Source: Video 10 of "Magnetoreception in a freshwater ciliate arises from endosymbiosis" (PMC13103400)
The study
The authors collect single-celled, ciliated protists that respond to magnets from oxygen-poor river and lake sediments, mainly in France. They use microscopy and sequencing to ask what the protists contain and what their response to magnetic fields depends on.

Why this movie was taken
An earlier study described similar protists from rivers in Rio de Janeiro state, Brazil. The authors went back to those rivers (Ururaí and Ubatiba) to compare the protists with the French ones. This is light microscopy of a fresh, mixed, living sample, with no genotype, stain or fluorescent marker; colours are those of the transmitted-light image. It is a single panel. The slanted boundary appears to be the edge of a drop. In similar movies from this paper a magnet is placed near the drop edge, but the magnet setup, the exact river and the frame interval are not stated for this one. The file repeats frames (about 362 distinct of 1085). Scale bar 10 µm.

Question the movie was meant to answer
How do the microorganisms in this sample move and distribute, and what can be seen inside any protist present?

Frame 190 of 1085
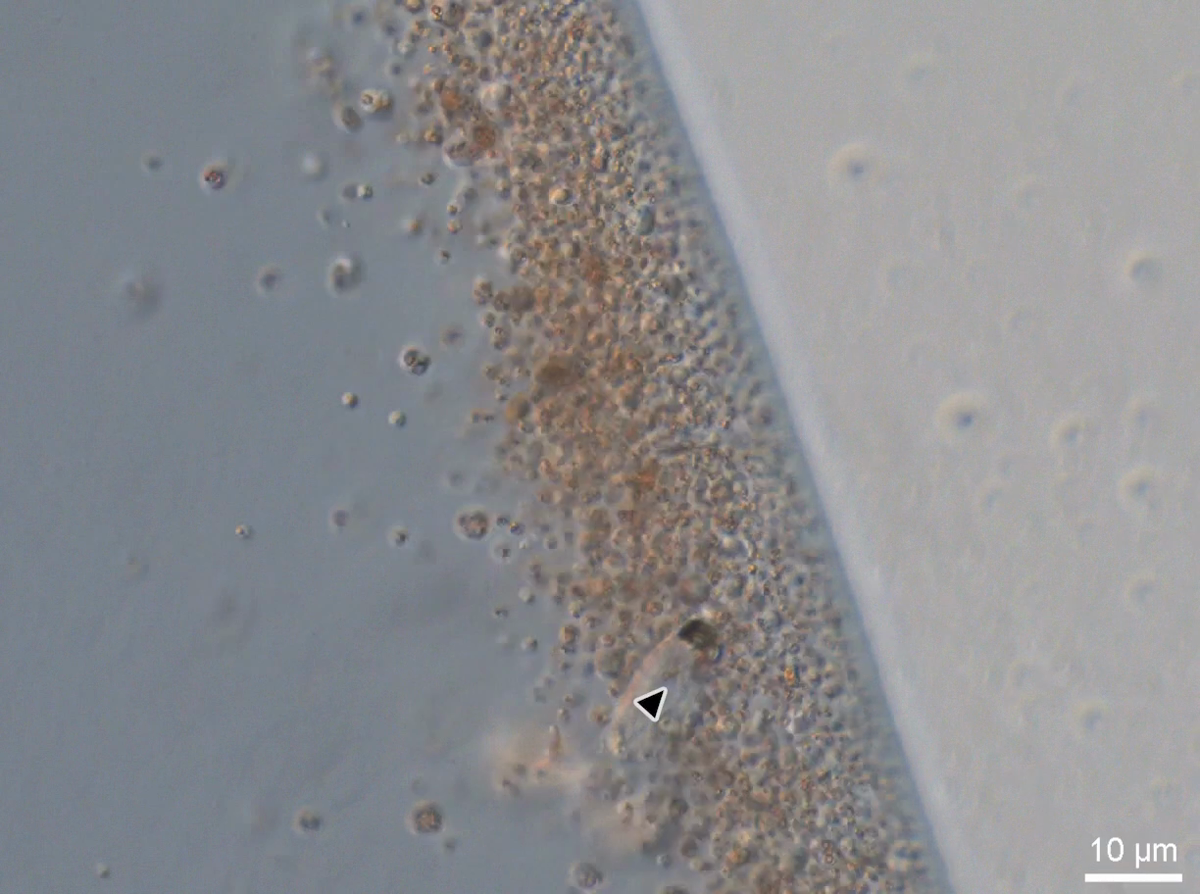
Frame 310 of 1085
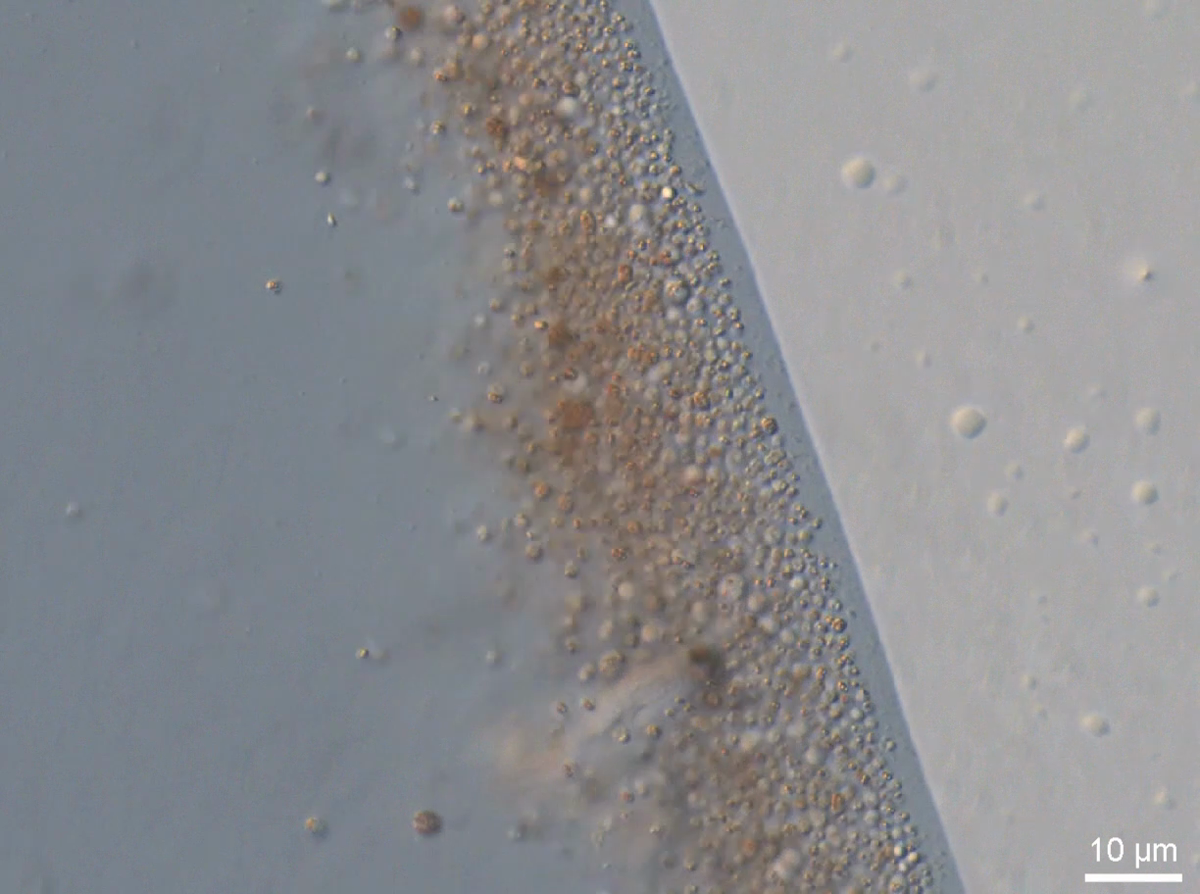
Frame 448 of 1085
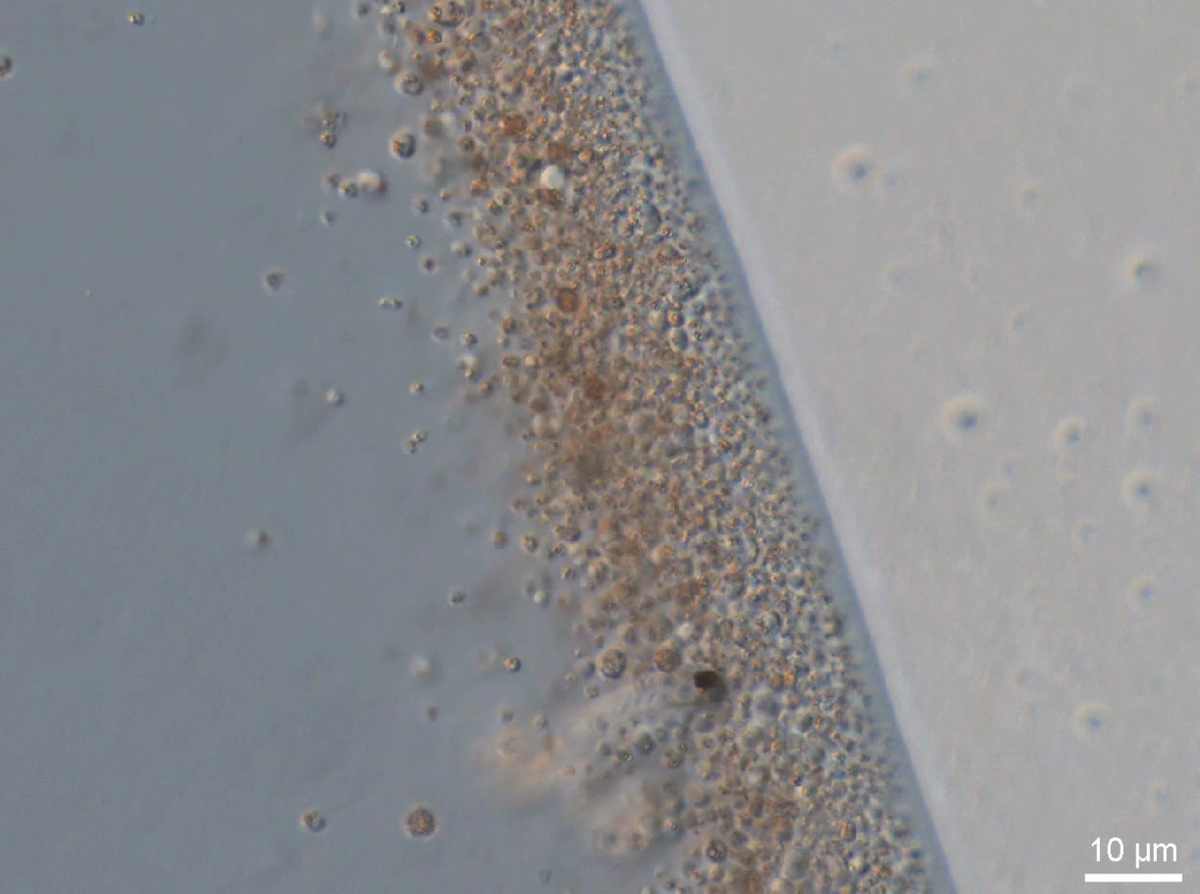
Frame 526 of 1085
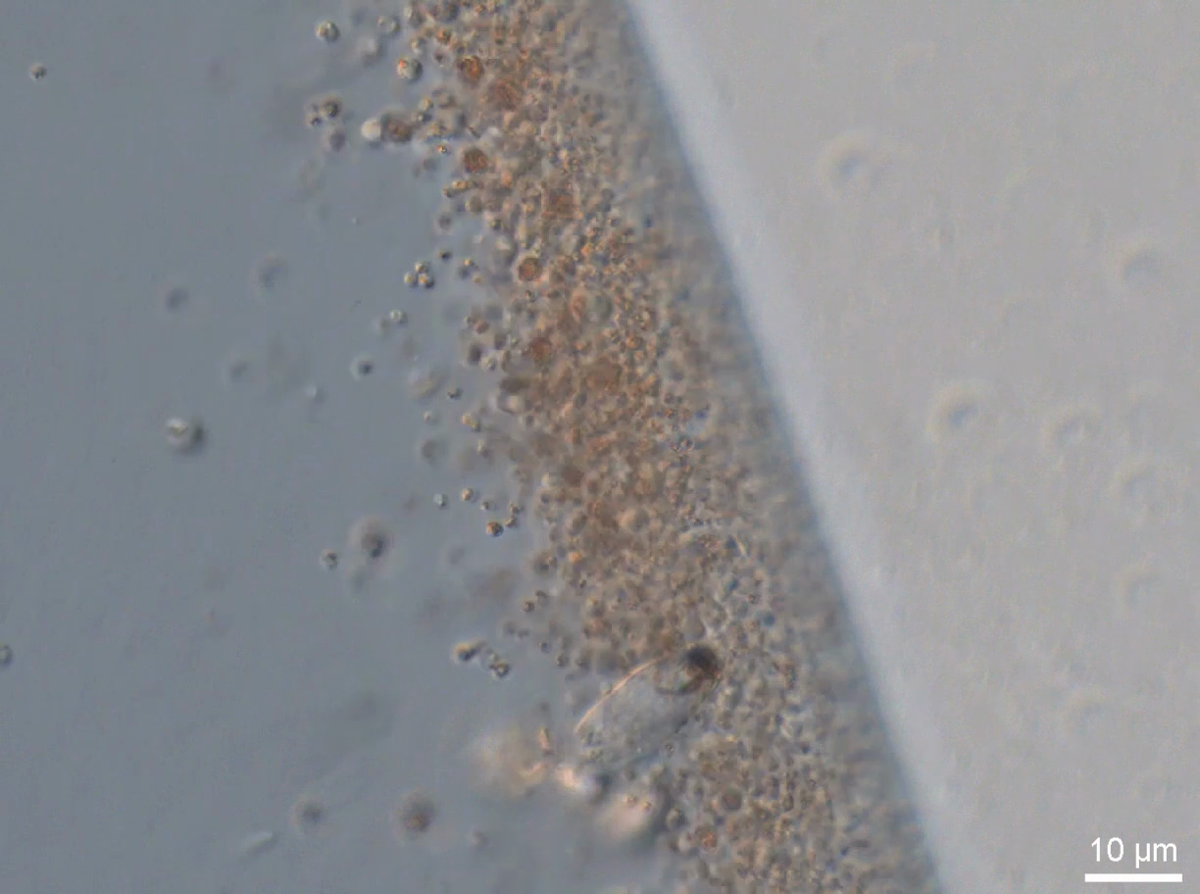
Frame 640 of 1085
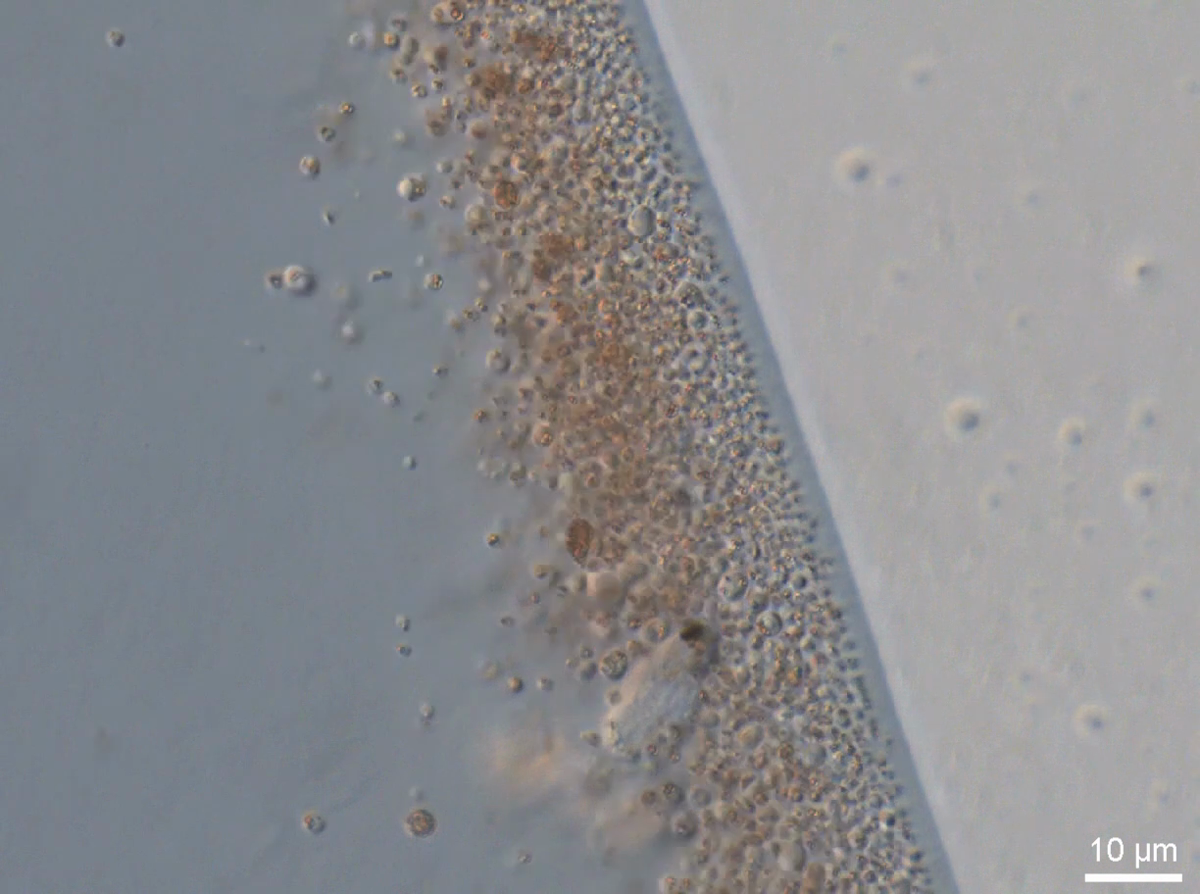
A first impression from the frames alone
The protist's turning looks like a sawtooth: quick resets to about square with the margin, then slow drift back to the same oblique heading. Seen in the contact sheets: with the axis measured from the perpendicular to the margin, the cell is about 35-40° oblique at 124-190 and slightly past square (about -10°) by 341-372. It then drifts mostly one way through roughly 10° (448), 20° (526), 30° (640) and 40° (775). A fast swing returns it to about -10° by 859-898, and it drifts again through about 5° (943), 20° (1006), 25° (1053) and 35° (1084). Both resets end at nearly the same heading, and the dark end never flips away from the margin. The notes describe rocking but not this asymmetry, and shorter rocking is superimposed on it. Inference: brief active bursts or a restoring torque could alternate with slow relaxation caused by crowding, weak flow or a skewed field. Purely random jostling would not be expected to give fast and slow phases in fixed directions. There are only two resets, angles are my estimates from thumbnails, and a cell tilted in depth gives focus-dependent angles.

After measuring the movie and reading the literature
Parked magnetic protist swings back while rolling
In one movie, one protist parked among magnetic bacteria twice swung its heading quickly by about 45-55° and recovered more slowly; in both quick swings its internal features also changed as if it were rolling about its long axis, and much the same side was seen again later.

This is one cell, one movie and two events. No field control, second cell or frame-by-frame roll angle exists, and none of the four other movies opened could test the claim.

The protist lies tail-down beside mineral grains with its dark end in a band of bacteria. Hand readings in 71 frames support the first reader's asymmetry. Heading stays at 36-39° until frame 263, falls to about -11° by 347, recovers to 34° by 613, stays flat until about 770, falls again to -11° by 877, then climbs to about 20°. Average falls are three to seven times faster than average rises. The steepest turns over a fixed window differ only about twofold, and rise 1 includes a dip and a quick stretch. So the trace is fall, uneven rise and plateau, not a clean sawtooth.

Focus does not create it: at matched focus heading ranges from -11° to 36°, and fall 2 proceeds at constant focus with no image shift. Handling remains a concern. Both falls follow focus changes and stage jogs bracket the first, although two other focus excursions passed without a fall.

When frames are straightened along the body, one internal face recurs hundreds of frames apart (correlation mostly 0.7-0.9). In 2 of 2 falls a different face is seen. In fall 2 the images are sharp: the groove goes, vacuoles appear at the other edge, and the cap changes shape. At nearly the same heading and focus, the usual face scores 0.79-0.86 in the rise and 0.48-0.58 in the fall. This is seen; that it is a roll about the long axis is the natural reading of it.

Several results limit the claim. Blur alone can bring the score down as far. The face is ambiguous in the early rises, so roll may outlast the swing. In plateau 1 the face drifts while heading is steady, so roll and heading are not strictly locked. Whether the roll is complete, what drives it and whether it causes the swing are untested. An inclined magnetic moment makes a simulated bacterium precess, but that is only an analogy here.

The first reader's 'active burst' idea is partly supported; 'restoring torque' and 'crowding' are not tested. The source paper uses this movie to show magnetosome chains; its one figure of the Brazilian protist is electron microscopy, and its swimming passages describe French cells. Rolling is ordinary for ciliates. What is left as new is modest: a parked magnetotactic protist whose two quick swings came with roll.

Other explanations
Approximate shares of the remaining 0.4.

1. The two coincide without a link: the cell turns and rolls as parts of one active, avoidance-like burst, or as unrelated motions. For: roll drifts without swing in plateau 1. Against: 2 of 2 falls show both. 0.15.

2. Passive push, flow or handling disturbance. For: dense moving neighbours; focus moves before both falls; stage jogs around fall 1; flow beside the cell not measurable in fall 2. Against: two focus excursions without a fall; no coherent band flow in fall 1 (medians under 1 px per 6 frames). 0.13.

3. Random jostling, two chance falls. For: n=2, uneven rise, only about 2-fold peak asymmetry. Against: repeated plateau, low heading and face. 0.07.

4. Focus or depth tilt. For: cell is tilted in depth; face scores fall with blur. Against: headings differ by 47° at matched focus; fall 2 proceeds at constant focus. 0.03.

5. Magnet moved. Not recorded; band stays in place. 0.02.

Stage shift as the cause of the angle itself is excluded in fall 2 from 835 (0.0-0.2 px per 6 frames).

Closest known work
Opened: PMC13103400 (source). Same: magnetic ciliates, helical swimming with cilia, ping-pong motion at a drop edge. Differs: no parked cell, no heading or roll trace.

Opened: PMC7987682 (selected passages), nearest for mechanism. Same: a magnetic moment inclined to the propulsion axis precesses and gives double helical paths. Differs: simulated free bacterium.

Not opened, search results only: PMC8187229 (model ciliated swimmers spin about their main axis), PMC10206458 (Paramecium contacts and avoiding reactions at pillars), PMC9365388 (magnetotactic bacteria in small chambers). The earlier Brazilian-protist paper was not read.

Left as new: one parked magnetotactic protist with repeated fast swings accompanied by roll and slower recovery. Rolling itself is ordinary in ciliates.

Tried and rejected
Automatic body-axis detector: failed validation. Margin fit: failed in 3 of 4 frames; the frame-641 slope, which agrees with the visible edge, was used. Band flow: phase correlation unreliable in the 'upper' and 'below' patches and beside the cell in fall 2. Continuous sawtooth: replaced by rise plus plateau. My own first wording, that roll is arrested throughout rises and plateaus: withdrawn, because checks show ambiguous faces in the early rises and a drifting face in plateau 1. Roll direction, amount and time in seconds: not determinable. Checks gave no output and a check was a syntax error; redone as 8 and 24.

